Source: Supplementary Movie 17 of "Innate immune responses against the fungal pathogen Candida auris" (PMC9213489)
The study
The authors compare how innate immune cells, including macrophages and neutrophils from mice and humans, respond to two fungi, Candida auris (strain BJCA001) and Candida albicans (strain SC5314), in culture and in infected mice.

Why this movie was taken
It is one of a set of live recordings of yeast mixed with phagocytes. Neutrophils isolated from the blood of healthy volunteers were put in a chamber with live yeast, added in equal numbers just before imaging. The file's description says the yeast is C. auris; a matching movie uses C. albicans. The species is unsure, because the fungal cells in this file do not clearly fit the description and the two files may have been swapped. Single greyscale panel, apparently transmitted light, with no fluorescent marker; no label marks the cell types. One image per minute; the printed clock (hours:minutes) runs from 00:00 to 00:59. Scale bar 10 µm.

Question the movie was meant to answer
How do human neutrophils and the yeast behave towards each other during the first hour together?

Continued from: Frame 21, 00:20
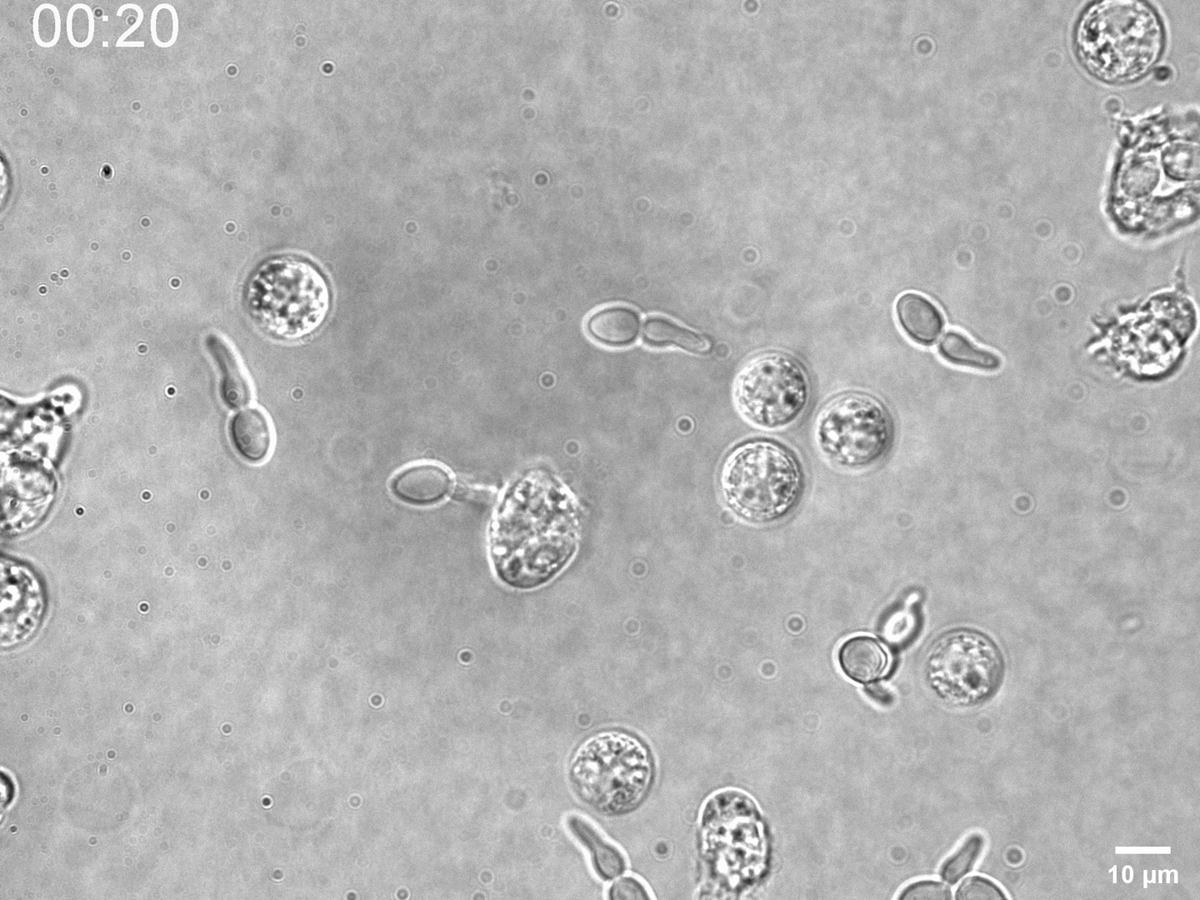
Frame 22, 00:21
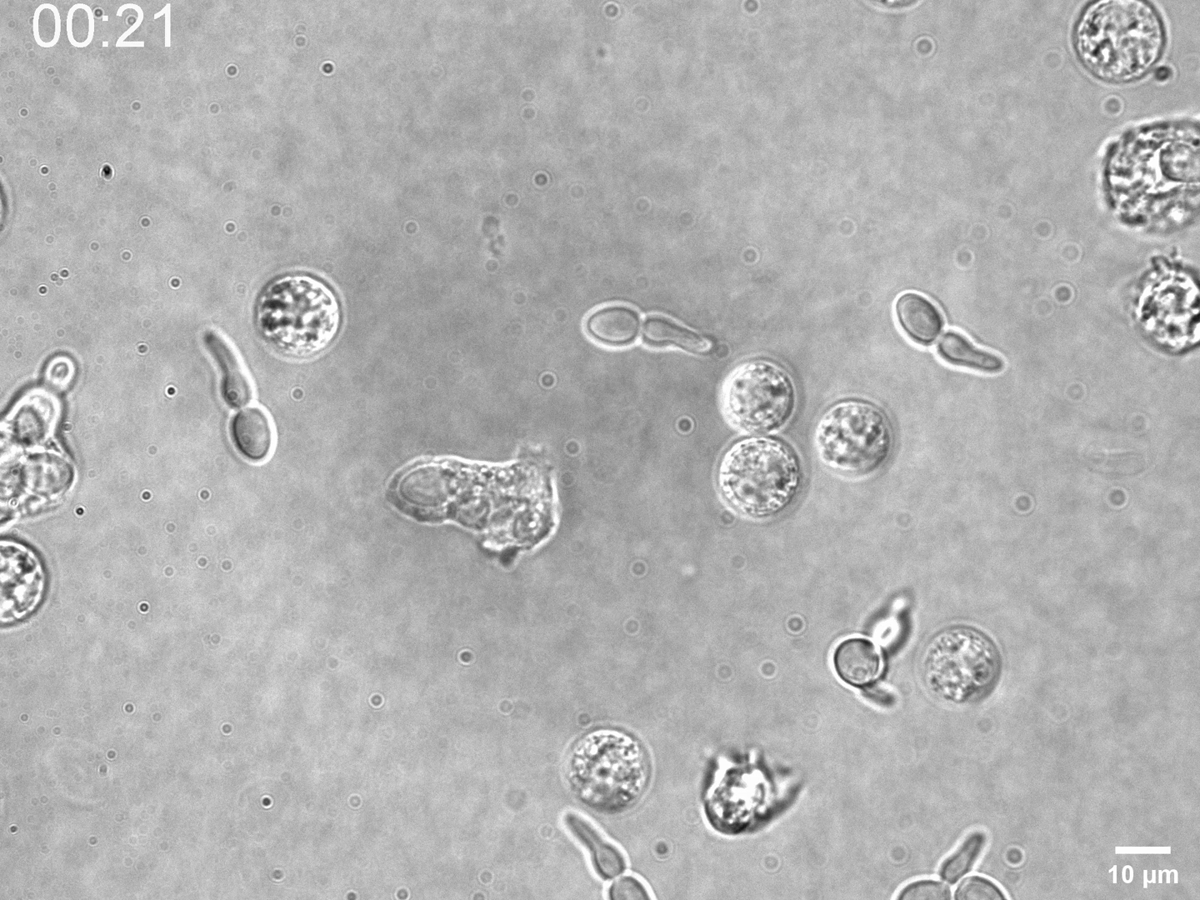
The bottom neutrophil, now near mid-field, has switched from gripping the bud to covering the whole budding pair, probably its third capture. Within one minute its front surged about 19 µm along the bud and past the mother, which stayed in place, so the neutrophil moved over the yeast rather than reeling it in. The mother's oval outline now lies inside the cell's margin without its bright halo. The bud's pale look at 00:20 was therefore more likely early covering than tilt. Receptor binding along the wall, driving actin-rich membrane forward, would explain this speed; whether the phagosome is sealed is unknown. Rounded outlines deeper in the cell fit earlier meals.

At the left edge, the granular body of the upper-left neutrophil no longer shows, so it has crawled out of view or spread thinly. Two oval outlines stand out there within one smooth margin, the upper one carrying the small, bright-rimmed bud, so the bud remains exposed while its mother may be partly covered.

The neutrophil near the bottom has contracted and ruffled again without touching yeast, suggesting repeated contractile cycles. The round neutrophils remain unpolarised.

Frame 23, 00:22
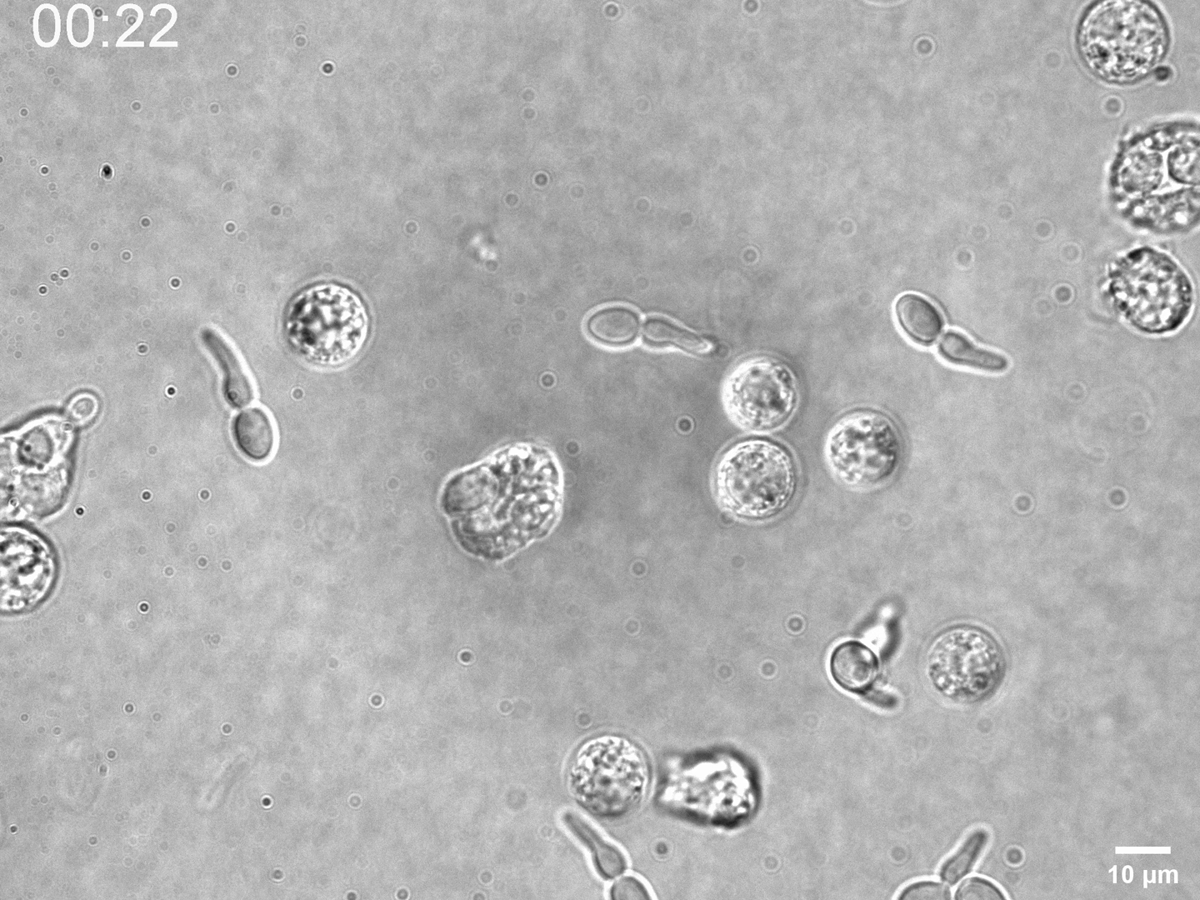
The mid-field neutrophil has gone from spreading to contracting, and it took its latest catch along. The end covering the yeast pulled back about 9 µm while the opposite side barely moved, and the mother's rounded outline shifted inward with it. No bright-edged yeast remains where the pair lay, so the yeast is now firmly held and probably internalised, strengthening the case for a third capture. Myosin tightening the cortex after the actin-driven surge would explain this, and the same reach-then-contract sequence followed its second capture. A cleft still sets the yeast-bearing lobe apart, so closure of the phagosome remains unproven.

The ruffled neutrophil at the right edge again shows two rounded outlines, favouring lasting phagosomes; its neighbour has withdrawn its projections and rounded up. At the left edge, the small bud moved with the cluster and stays necked to its oval mother, so the cluster is holding this yeast even if it has not closed over it. The refractile neutrophil near the bottom moved up against a round one, which did not respond. Free yeasts changed little.

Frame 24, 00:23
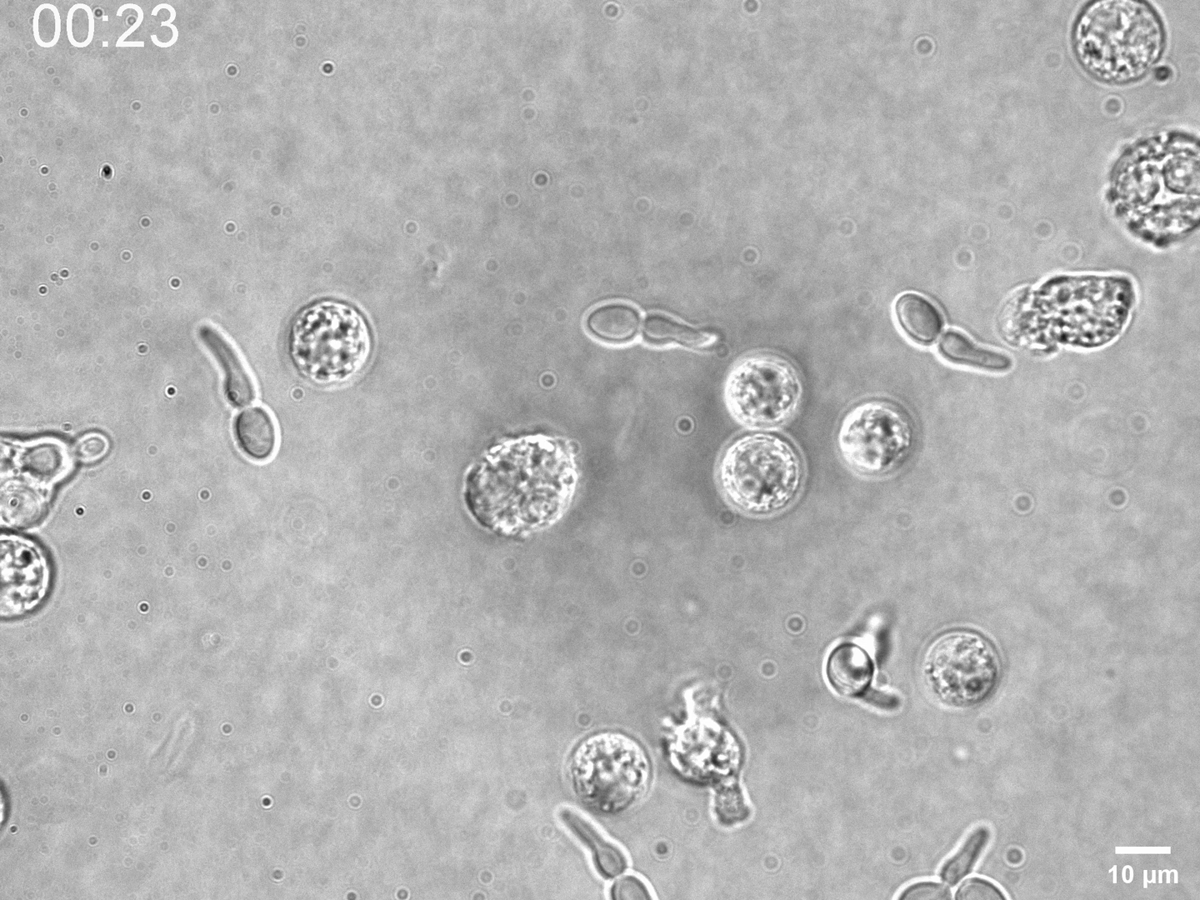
A neutrophil at the right edge has switched from resting to hunting: the cell that had withdrawn its projections and rounded up by 00:22 stretched to about 24 µm and advanced roughly 14 µm toward a budding pair. Its thin, ruffled front now lies within a few micrometres of the bud tip, with the granules behind, as expected when actin pushes a granule-poor leading edge. The direction fits chemotaxis, but one step could be chance.

The mid-field neutrophil has rounded up, and the cleft around its yeast-bearing lobe is gone. Its catch is therefore probably drawn fully inside, strengthening the third capture, though granules now obscure it.

The refractile neutrophil near the bottom pushed out protrusions at opposite ends, perhaps competing fronts, without touching yeast.

At the left edge, the small bud and its bright-rimmed mother swung round together, so the cluster holds this yeast but has probably covered only part of it. Round neutrophils only drifted.

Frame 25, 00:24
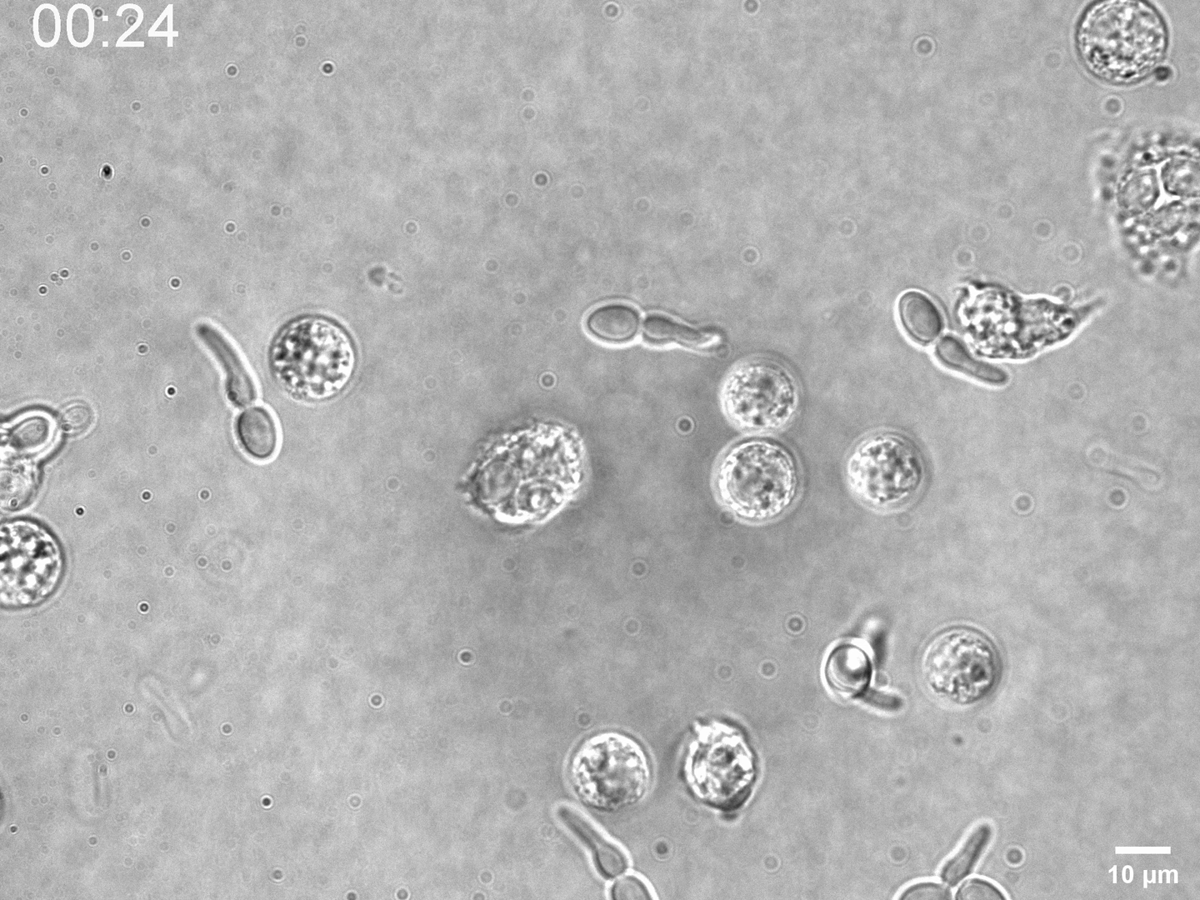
The right-side neutrophil has gone from approach to contact, strengthening the case for chemotaxis. Its front advanced about 8 µm past the bud tip and now lies along the bud up to the bud neck, while its rear has narrowed into a pointed tail, as expected when myosin squeezes the back as actin drives the front. The bud has swung slightly aside but keeps its bright outline, so the neutrophil is pressing on it without a visible cup.

The mid-field neutrophil now shows two rounded outlines among its granules. These fit yeast in phagosomes and support several captures, though they cannot be matched to particular meals. At the right edge, the yeast-laden neutrophil looks flatter, with a beaded margin around its outlines; it may be spreading or blebbing.

The bottom neutrophil has withdrawn both protrusions and become compact, another contractile cycle without yeast. At the left edge, the knob and oval moved together, supporting bud and mother; the oval's bright rim suggests incomplete uptake. Round neutrophils still do not polarise.

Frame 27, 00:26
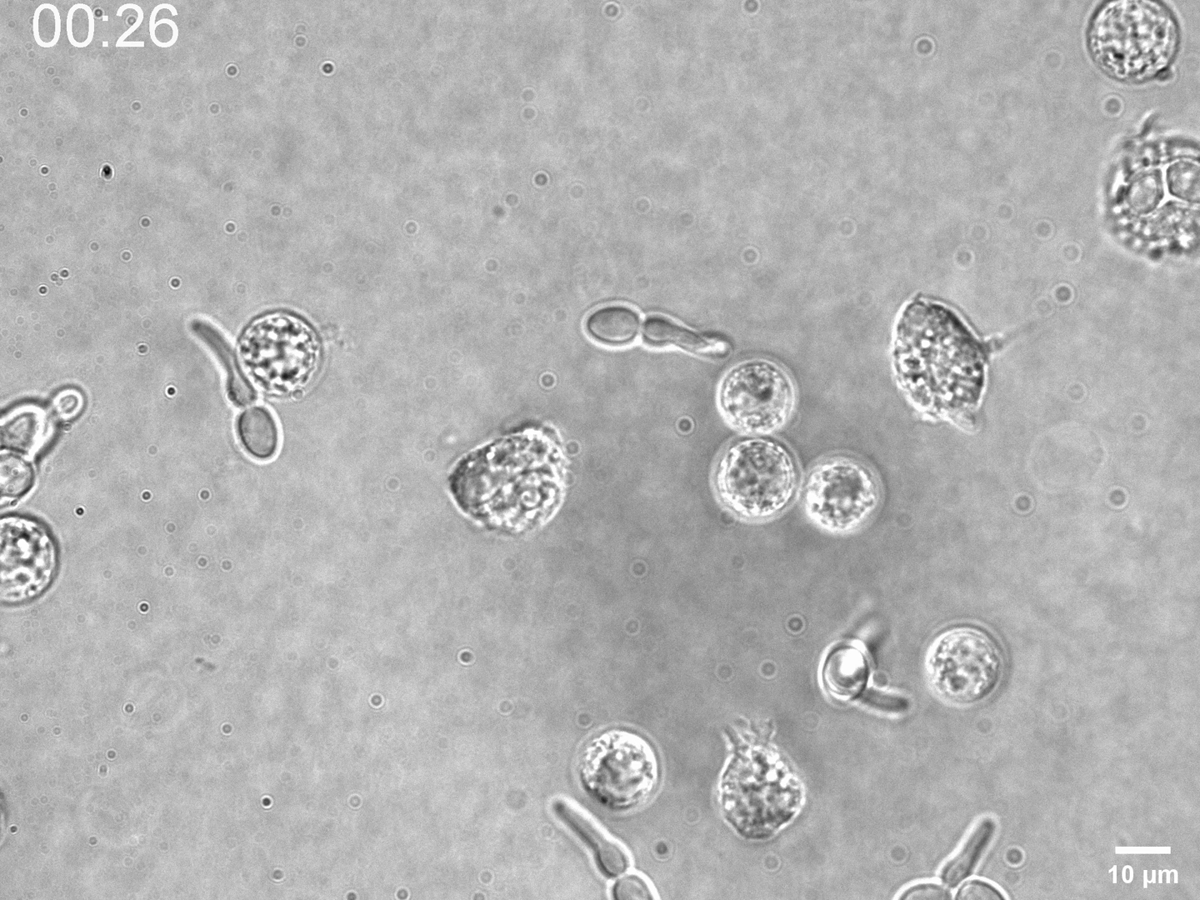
The right-side neutrophil has gone from contact to probable capture of both mother and bud. By 00:25 its membrane had advanced over the pair, leaving the mother's outline visible inside one end while ruffles reached past the bud tip. By 00:26 the cell was a compact oval about 26 µm long, with no free yeast left. Receptor binding probably drove actin-rich membrane along the wall, followed by contraction; a thin strand at the old rear looks like a retraction fibre or uropod remnant. Granules now hide the yeast, so phagosome closure is unproven, but the sequence from approach to covering strengthens the case for chemotaxis.

The mid-field and right-edge neutrophils keep their internal outlines, favouring retained meals. The right-edge cell's beaded margin has partly drawn in, and it has a fine projection, so it is still active.

The bottom neutrophil re-expanded after compaction, with a tuft of fine projections that could be front or rear. A round neutrophil drifted about 6 µm against the upper-left bud without a visible cup, so contact alone still does not trigger uptake.

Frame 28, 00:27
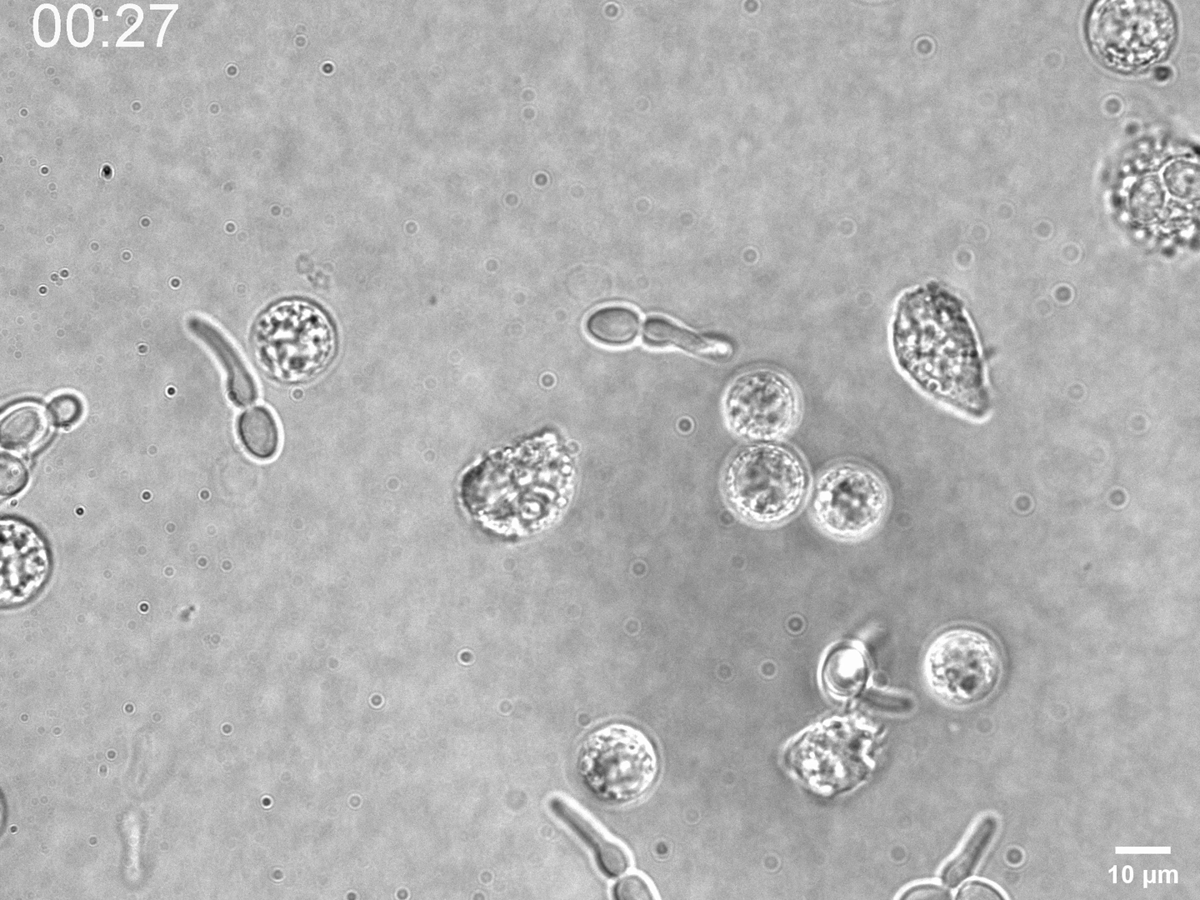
The contracting-and-ruffling neutrophil near the bottom has at last found yeast. In one minute it travelled about 15 µm up and to the right and now meets the multi-budded yeast near the base of its lower bud, with fine projections along the yeast-facing side. Such a step probably needs a stable actin-rich front with myosin drawing in the rear. The tuft at 00:26 did not point straight at this yeast, so the cell turned; a fungal cue or chance could explain that. Mother and bud keep their outlines, so this is contact without a cup.

The right-side neutrophil has stretched into a smooth-ended spindle, its trailing strand now visible only as a stub, with no yeast released, supporting its capture. The right-edge cell's margin is beaded again, with small bodies around it, so blebbing or early damage is possible, although its internal outlines persist.

The upper-left round neutrophil drifted off the bud, confirming weak adhesion. At the left edge, mother and bud now look sharply outlined, weakening the case for uptake there.

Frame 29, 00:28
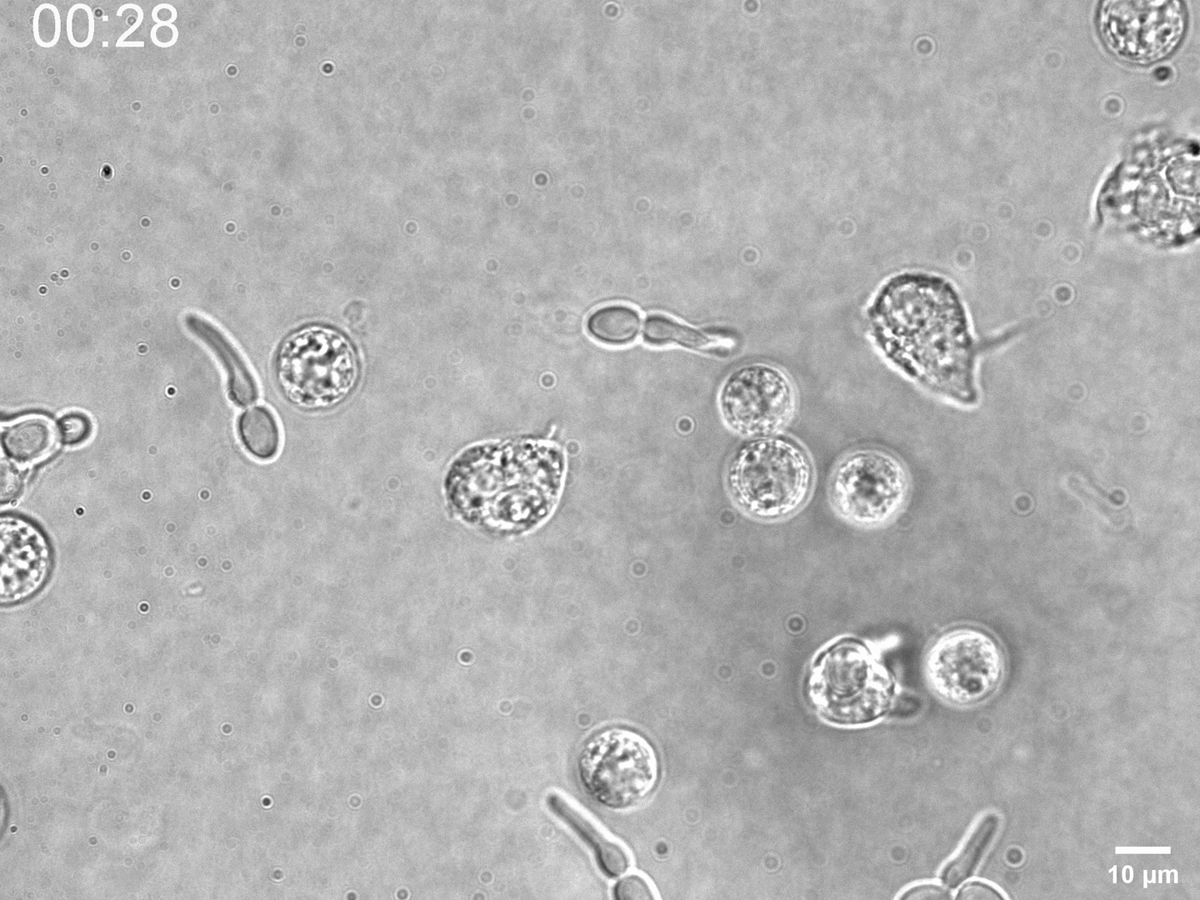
The neutrophil near the bottom has turned its new contact into rapid but incomplete uptake. In one minute its body moved about 13 µm over the multi-budded yeast while the mother stayed in place, so the cell advanced around its target rather than reeling it in. The mother's oval outline now lies inside the smooth, rounded neutrophil without its separate halo, but both buds still stick out, the lower one only at its tip. Receptor-driven actin probably spread quickly over the mother, while the branching shape slows closure. The phagosome is therefore probably still open, or the neutrophil is only draped over the mother.

At the right edge, the beaded margin has given way to a curved, sheet-like edge with the internal outlines retained, which favours active remodelling over early damage. The mid-field neutrophil's rounded outlines stand out more clearly, supporting retained meals. The right-side neutrophil's thin strand is visible at full length again on the same flank, so it probably persists as a retraction fibre tethering the old rear. Round neutrophils only drifted.

